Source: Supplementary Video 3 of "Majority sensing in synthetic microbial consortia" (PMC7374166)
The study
The authors engineer two E. coli strains that signal to each other with quorum-sensing molecules. In the circuit filmed here, each strain makes a signal (C4-HSL from the cyan strain, C14-HSL from the yellow strain) designed to make the other strain express a repressor of its own signal synthase and fluorescent protein.

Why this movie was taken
It is one replicate of co-culture in a 'Hallway' microfluidic device, whose small trapping chambers open onto a media flow channel and allow strain proportions to vary. Strains were mixed equally before loading; fresh medium without IPTG or ribose flowed continuously. Single panel: phase contrast (grey) merged with sfCFP (cyan, cyan strain) and sfYFP (yellow, yellow strain). Both reporters are regulated and carry degradation tags, so brightness reports expression state; an unlabelled cell may belong to either strain. Frames are 6 min apart; the printed clock runs 0 to 990 min. Scale bar 50 µm.

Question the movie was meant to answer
How do the space occupied by each strain and the fluorescence of each strain behave over time, and are the two related?

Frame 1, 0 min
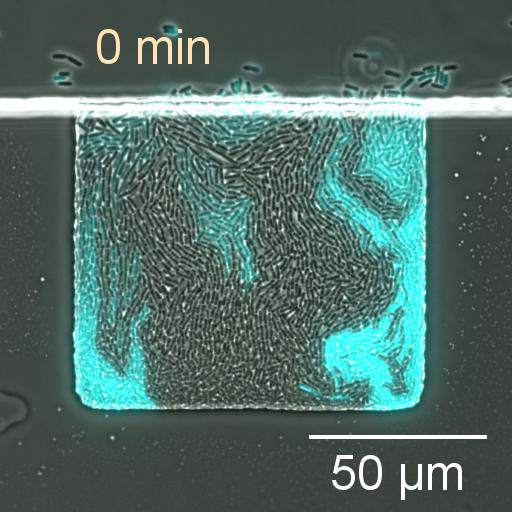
Two E. coli strains share this trap in a mutual-repression circuit. The cyan strain makes C4-HSL, which should induce a repressor in the yellow strain that shuts off its synthase and sfYFP; the yellow strain's C14-HSL should do the same to the cyan strain. The signals diffuse between cells, so each strain's influence should depend on both its expression state and its abundance. Growth in the packed chamber pushes cells out of the open side, where flowing medium removes cells and signal, so lineages can gain or lose space. Degradation tags let the reporters fall when synthesis stops. The movie asks whether occupancy and expression move together.

The trap is already full, and the circuit appears to be in a cyan-ON, yellow-OFF state: sfCFP fills patches along both side walls and the back corners, while the large central population shows no clear sfYFP. Those dark cells are probably mostly repressed yellow strain, though silent cyan cells cannot be excluded. Sharp patch borders suggest clonal lineages growing as blocks. Along one wall sfCFP falls steeply from the corner to the mouth, where cells look longer; along the other it hardly falls. Faster growth near the mouth may dilute the reporter, but dilution should act at both walls, so lineage or local signal differences could contribute.

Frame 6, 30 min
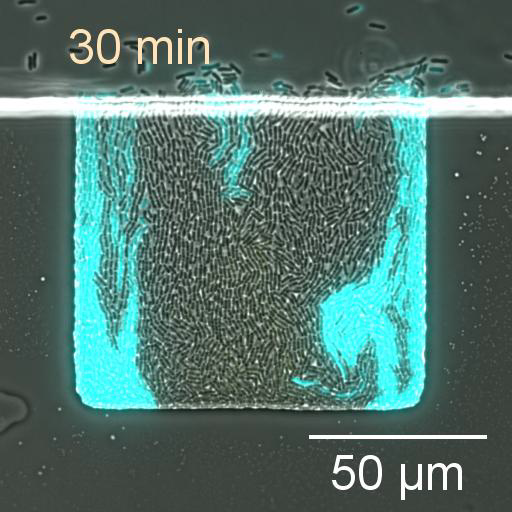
Growth is flushing the trap: cells divide against the closed back wall, and their progeny push toward the mouth, aligning with the outflow. The tail of the central cyan-strain island travels about 25 µm toward the opening, and much of the island and of the band near the mouth by one side wall leaves, replaced by dark cells from deeper inside. Lineages holding the back corners barely move and keep feeding streams along both walls, so position near the back probably decides who keeps space.

Meanwhile sfCFP rises in the cells that remain, including the nearly stationary corner patches, so increased expression, not just transport, is likely. Weak C14-HSL repression from a silent yellow strain would fit. The cyan strain thus brightens while losing ground in the middle. The dark majority is beginning to respond too: a very faint sfYFP signal rises through its middle and back, but not yet near the mouth, so some of these cells are yellow strain leaving repression.

The earlier mouth-ward dimming has largely gone along the walls, weakening a steady growth-dilution explanation.

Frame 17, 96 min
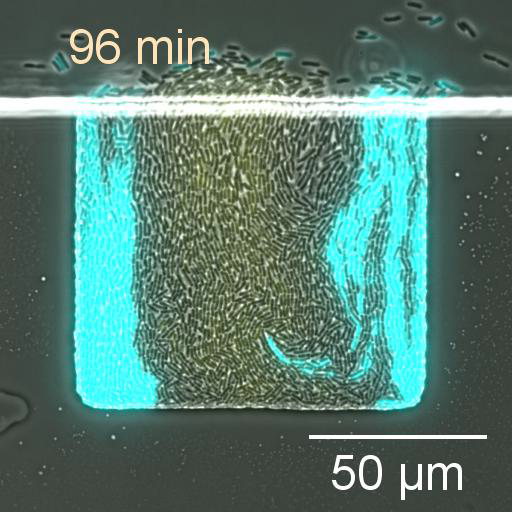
The central majority is leaving its repressed state: the sfYFP signal that was only a trace at 30 min becomes plain by about 42 to 54 min and strengthens through 96 min, confirming that many of these dark cells are the yellow strain. It starts in the middle and back and reaches the mouth last, yet by 96 min the mouthward half of the central stream is brightest, while cells bordering the sfCFP patches stay dark. Lower C4-HSL far from its producers would explain the dark margins, and washout may help near the flow, but the deep start means washout is not the only trigger. Small signals spread quickly over such distances, so lineage or growth differences could contribute.

Outflow keeps re-sorting the lineages. The central cyan island is gone by 54 min, and the inner bulge by the other wall is stretched mouthward and split by dark cells, leaving only a thin tail. The opposite corner lineage instead expels a dark wedge and becomes a nearly solid band. The bulge looks paler late mainly because dark cells thread through it; its own cyan cells dim only slightly. Corner sfCFP stays high.

The yellow strain thus gains expression without an obvious gain in territory.

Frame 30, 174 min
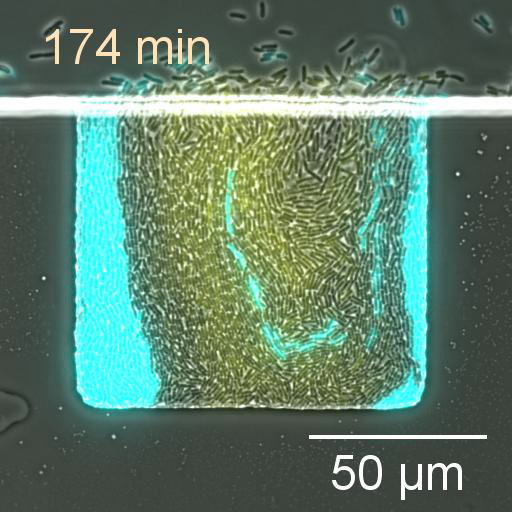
The yellow strain is now derepressing across most of the middle while the cyan strain loses ground, so occupancy and expression begin to move together. Outflow sweeps the cyan bulge beside one wall toward the mouth between 96 and about 150 min, leaving thin strands and a narrow band fed from its corner; the opposite band stays solid. Fewer producers should mean less C4-HSL, which could reinforce the sfYFP rise that had already begun.

The yellow strain stays dim in the margins beside both walls, as expected near C4-HSL sources. The dimmer margin, though, is beside the receding band, where sfYFP is about half that at the same distance from the thick solid one. Current producer number nearby therefore does not set expression alone; these cells lay against the bulge until recently, so a lag in recovery is likely, and cyan strands still run among them. Elsewhere sfYFP brightens right up to a thin cyan lineage that growth draws from the back into a long strand, so a few producers apparently add little local repression.

That strand also keeps clear sfCFP amid sfYFP-expressing neighbours. C14-HSL is probably still below an effective dose there, or repression lags.

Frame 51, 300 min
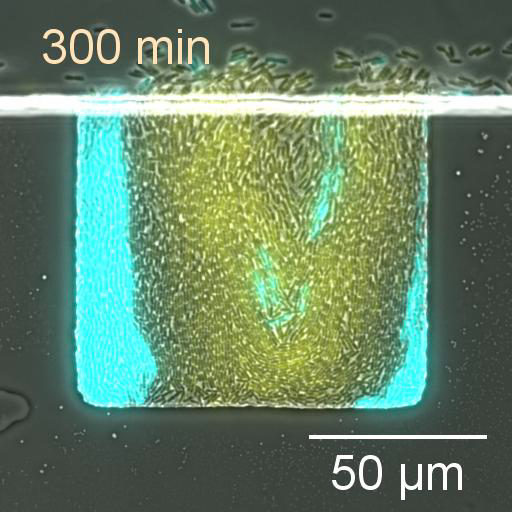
The yellow strain strengthens its expression and gains space, mostly where the cyan strain recedes. Outflow wears the thinner cyan wall band down to a broken strip toward the mouth, and sfYFP next to it rises about two- to fourfold; it also rises at the middle of the back. Less local C4-HSL would explain this. Beside the thick opposite band, which barely shrinks, the yellow-strain margin brightens far less, so the once dimmer margin catches up. That contrast supports a dose dependence on nearby producers, acting with a delay.

Growth pulls the central cyan lineage apart: one arm is swept out, the other is carried mouthward, and the base creeps only about 9 µm. The cells behind it are carried mainly sideways along the back wall, into the faster stream at one flank, so their growth hardly pushes the base outward. These fragments look slightly dimmer by 300 min although wider, while corner sfCFP stays high. This may be early C14-HSL repression, though dilution remains possible. The thin band's corner lineage has widened along the back wall, so a cyan reservoir survives.

Loosely ordered cells near the central mouth remain dim; faster growth or signal washout could contribute, and their strain is uncertain.

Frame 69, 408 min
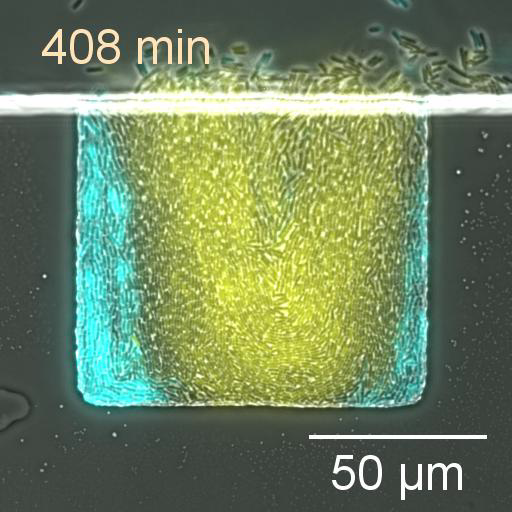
The circuit is now flipping: the cyan strain is shutting down where it still holds its ground. The central fragments, surrounded by the yellow strain, fade first, losing half their sfCFP by about 350 min and almost all by about 396 min as they are pushed about 25 µm mouthward. The thick wall band follows from about 354 to 372 min, although it narrows mainly near the mouth, and by 408 min both back corners have dimmed, the smaller one more. Corner cells are nearly stationary and had stayed bright for hours, so dilution alone is unlikely; C14-HSL from the yellow strain has probably passed an effective dose, and the order fits exposure to that strain. Very bright cells saturate the display, so the band's decline may start somewhat earlier.

Shutdown is patchy. From about 324 to 360 min dark cells appear at the deep inner base of the thick band and thread mouthward through its inner half as growth carries them. They could be early-silenced cyan or repressed yellow lineages; one cell at their edge already shows sfYFP. Bright cyan clusters persist beside them, so lineage matters alongside C14-HSL exposure.

sfYFP strengthens through the middle and begins to fill the dim margins, as expected if C4-HSL is falling, which would reinforce the switch. Fluorescence and occupancy therefore separate here: silent cyan cells probably remain in the bands and in the central wedge near the mouth.

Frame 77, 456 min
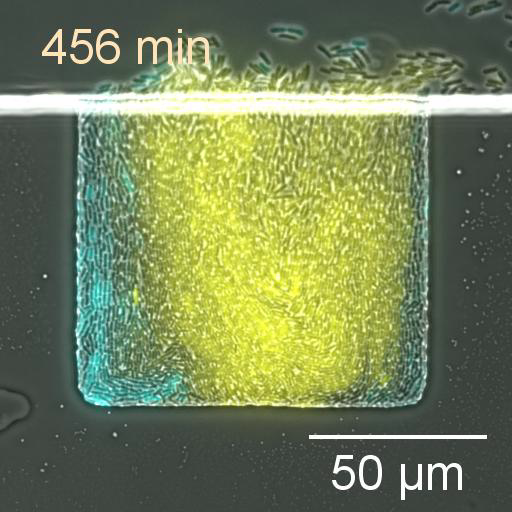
The cyan strain is now being silenced over most of the ground it still holds, completing much of the switch. In the thick wall band sfCFP falls steadily, soonest in the inner half, while the wall, the nearby corner and a layer along the back stay on longest; the smaller opposite corner has lost about three-quarters of its signal by 432 min and is nearly dark by 456 min. This order fits greater C14-HSL exposure near the yellow majority, but surviving patches still suggest lineage differences.

Two processes darken the band. Its outer half is repressed in place: flow runs straight along the wall and sfCFP falls even in the slow cells at its base. Its inner half also changes hands. One bright sfYFP cell there travels about 13 µm mouthward with almost no sideways shift, and faint sfYFP rises among the dark cells between it and the outer band. So the inner half holds yellow-strain lineages, fed mouthward from a small foothold at the band's base rather than pushing in from the side; some silent cyan cells may be mixed in.

The yellow strain brightens throughout and fills most of its former dim margins, even near the dark corner, as expected if fewer active producers leave less C4-HSL. Outflow removes or obscures the last visible central cyan remnant. Occupancy lags expression most clearly along the walls, where silent cyan cells probably remain.

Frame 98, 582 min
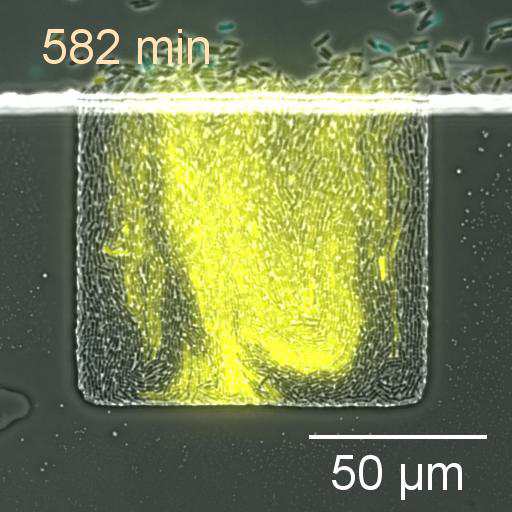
The switch is now complete, and the silenced cyan strain begins to regain space. Its remaining sfCFP drops out of the wall and corner by about 516 min, while sfYFP rises in the yellow strain and lights the inner half of the former cyan band up to a sharp border about 8 µm from the wall. Only the dark cells outside that border and around the corner are left as probable silent cyan strain there.

From about 516 min, dark cells from both back corners expand, probably silent cyan lineages. One corner sends a tongue mouthward that cuts off a strip of yellow strain; the other widens along its wall and spreads under the yellow population, lifting much of it off the back wall, where its contact shrinks from about 56 to 42 µm. Back-wall position gives these lineages leverage, and shedding expression cost may speed their growth while the yellow strain now bears that cost, though growth rate is not measured here.

sfYFP stays bright right up to the domain that undercuts the central population, as expected if those dark cells make little C4-HSL; the cut-off strip is dimmer. Occupancy and expression now move in opposite directions.

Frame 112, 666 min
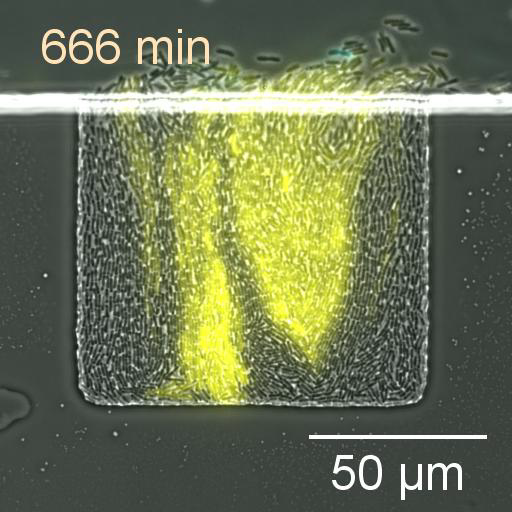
The silent lineages, probably the repressed cyan strain, keep taking space from the yellow strain by displacing it from the back. Dark progeny from the corner that undercut the yellow population push along the back wall and mouthward through the sfYFP-expressing cells, forming a strand that by 654 to 666 min divides them almost to the mouth. One yellow lineage keeps a foothold on the back wall that narrows from about 42 to 29 µm. The other, cut off from the wall, shrinks from a rounded mass to a V, its tip nearly stationary where growth-driven flow is slow.

One bright cell in the dark band along the wall above that same corner reports that flow: it moves about 40 µm and accelerates toward the mouth, its distance from the back doubling in about 42 min. If flow is mainly lengthwise, this suggests a comparable doubling time for the surrounding cells.

sfYFP stays high at the foothold but weakens in the outer strip and parts of the detached mass. Dilution or early C4-HSL repression could explain this, but no clear sfCFP has returned inside the trap, so occupancy changes before a visible reverse switch.

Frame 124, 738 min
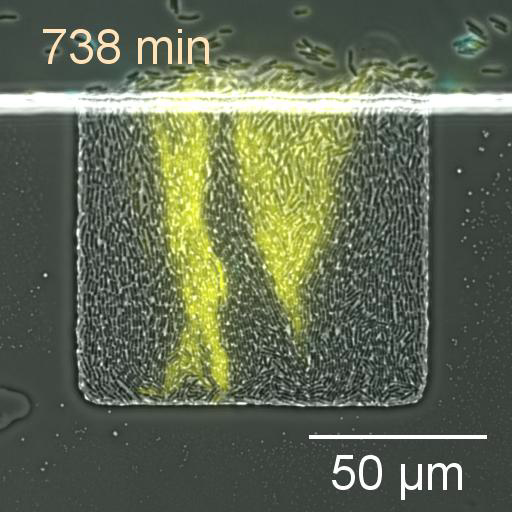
The silent lineages, probably the repressed cyan strain, keep squeezing out the yellow strain, whose expression now falls too. Their progeny widen the dividing strand into a wedge, and outflow drains the yellow mass that lost its back-wall base: at mid-depth it narrows from about 30 to 20 µm, and its tip thins to a fading thread. The outer yellow strip fades away by the opposite wall.

The remaining foothold shrinks from about 29 to under 10 µm of back wall and splits there, with dark cells between its legs. Some of its brightest cells are carried mouthward, lighting the strip downstream while dimmer cells hold the base. Dimming in this slow-flow region suggests reduced synthesis, as expected if C4-HSL is rising, although dilution could contribute. A bright pair at the strip's inner edge stays on as it moves mouthward, so the decline varies between cells.

From about 714 to 738 min a very weak sfCFP signal rises in the deep dark domain by the corner that fed the wedge, while the opposite corner shows none. The first silenced cyan cells are thus probably leaving repression where yellow producers are farthest. Occupancy shifted first; yellow-strain expression fell next, and cyan recovery is only starting.

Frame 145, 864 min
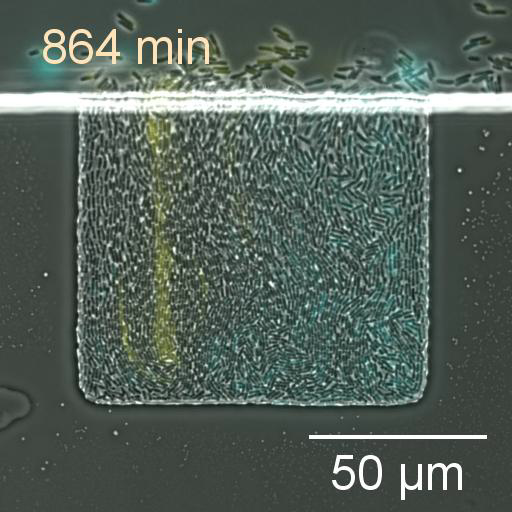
The circuit is now switching back: the yellow strain has lost most of its visible territory, and the cyan strain derepresses. Outflow clears most of the detached yellow mass by about 804 min, as expected without a back-wall base to replenish it. The foothold loses the back wall by about 770 min, and dark cells then build up behind it, about 4 µm deep at first and about 10 µm by 864 min. Its slow-moving base dims too, so C4-HSL repression probably adds to dilution.

sfCFP becomes plain in the deep corner region by 780 to 804 min and strengthens across that half by 840 to 864 min, lagging slightly nearer the middle. This confirms that the dark lineages there included silenced cyan strain. Losing C14-HSL producers would explain the order: occupancy changes first, then yellow expression falls, then sfCFP recovers.

The opposite wall band stays mostly dark. Nearby yellow cells may still supply C14-HSL, or it may contain silenced yellow strain. A few cyan cells light early beside bright yellow neighbours, again suggesting differences between cells.

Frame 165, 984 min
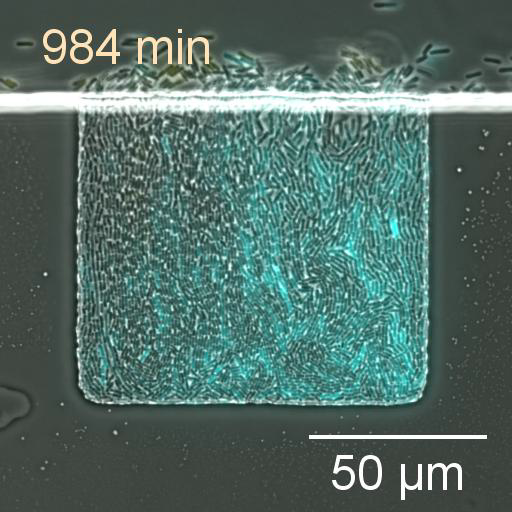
The circuit completes its reverse switch: sfYFP disappears from the trap and the cyan strain derepresses over most of it. The last yellow strip, without a back-wall base, thins and dims through 906 min and empties from its deep end: the deep third is dark by about 924 min, only the part near the mouth remains at 942 min, and a trace is left by 966 min. This is what outflow does to a lineage with no cells behind it, and C4-HSL repression probably dims what remains.

sfCFP strengthens first in the deep half already recovering, then spreads under the former foothold and reaches the opposite corner by about 930 to 942 min. That corner therefore held silenced cyan strain. Falling C14-HSL as yellow producers leave would explain the rise. Bright streaks drawn mouthward among dimmer neighbours suggest that derepression differs between lineages.

The opposite wall region toward the mouth stays mostly dark and may hold late-recovering cyan or repressed yellow strain. Weak sfYFP persists in cells outside the mouth, whose origin is uncertain. Here occupancy and expression realign, with sfCFP recovery lagging the takeover.

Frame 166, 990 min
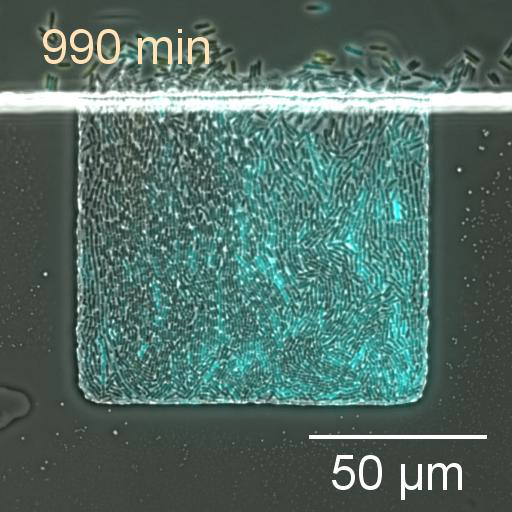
The trap ends in a cyan-ON state, with growth still carrying cells out and sfCFP still climbing slowly, by about 3% on average over these 6 min. One very bright sfCFP cell near the wall moves about 5 µm mouthward, from roughly 50 to 55 µm from the back. If flow there is mainly lengthwise, this suggests a doubling time of roughly 40 to 50 min, close to my earlier estimate along the same wall. A cluster of bright cells nearby, where neighbours lie obliquely, moves only about 2 µm, so the flow is uneven and the estimate remains rough.

The opposite wall region toward the mouth stays mostly dark, its strain unresolved; a few cells outside still carry weak sfYFP.

Across the movie, occupancy and expression are related but out of step. The silenced cyan strain regained space before sfYFP fell and sfCFP returned. Abundance probably feeds back on expression through signal supply, while growth and back-wall position reshape abundance. Expression cost may contribute, but remains untested here.

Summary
Two E. coli strains silence each other through diffusing signals, while growth in a packed trap pushes cells out of its open mouth. Lineages at the back wall feed those downstream, so losing that foothold usually means washout. At 0 min the cyan strain expresses sfCFP along the walls, and a dark, mostly repressed yellow strain fills the middle. sfYFP is a trace by 30 min and plain from about 42–54 min; by 300 min the yellow strain has brightened and gained ground. The cyan strain then loses sfCFP, first in fragments surrounded by yellow strain, from about 354 min along the walls, and everywhere by about 516 min, probably under C14-HSL. The outer half of its thick band is silenced in place, while yellow lineages fed from the band's base take the inner half. Dark lineages then spread from the back corners and displace the yellow strain, whose sfYFP weakens in places by 666 min and more widely by 738 min. sfCFP starts to return deep by one corner at about 714–738 min and is plain by 780–804 min, showing that much of this dark population was silenced cyan strain. By 966 min only a trace of sfYFP remains in the trap, and at 990 min the cyan strain is ON over most of it.

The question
The movie answers this partly. Occupancy and fluorescence both change greatly and are related, but out of step. sfYFP rises before 96 min while the cyan-lit share of the trap holds near 45–50%; that share then falls to about a third by 300 min. From 354 to 516 min the cyan strain goes dark over ground it partly keeps. From 516 to 720 min clearly sfYFP-lit area falls from about 85% to 44% of the trap with almost no sfCFP, and by 990 min sfCFP follows the takeover. Abundance probably drives expression through signal supply: in a sibling replicate whose trap starts about three-quarters cyan-lit (Supplementary Video 5), sfYFP appears about an hour or more later. Expression may affect growth in return. Silent cells cannot be assigned to a strain with certainty, signals were not measured, and this trap shows one full reversal, so causality and periodicity remain open.

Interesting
1. The probable cyan strain gains space while silenced. Relief from expression cost could speed its growth, but back-corner position could also explain it. Neither suffices alone: in Supplementary Video 5 a silenced band, probably cyan strain, keeps its wall yet shrinks, and in Video 4 visible cyan strain is lost. I am confident in the expansion, unsure of the cause. Tracking single-cell growth with constitutive strain markers, and repeating with synthase-free or non-signalling strains, would separate these.

2. Both strains express together for hours: at 174 min a cyan strand lies among sfYFP-expressing neighbours. C14-HSL may have been below threshold, or repression slow. The overlap is clear, the explanation tentative. Stepping exogenous C14-HSL on a cyan monoculture would measure threshold and delay.

3. Cells switch unevenly: cyan patches in the outer wall band and corner outlast their neighbours at 456 min, and bright streaks recover among dimmer cells at 990 min. Inherited repressor levels or plasmid copy number (if plasmid-borne) could cause this, but mixed strains can mimic it, as in the inner half of that band. I am fairly confident of the variation, less so of inheritance. Lineage tracking under uniform signal, with a repressor reporter and strain markers, would test it.

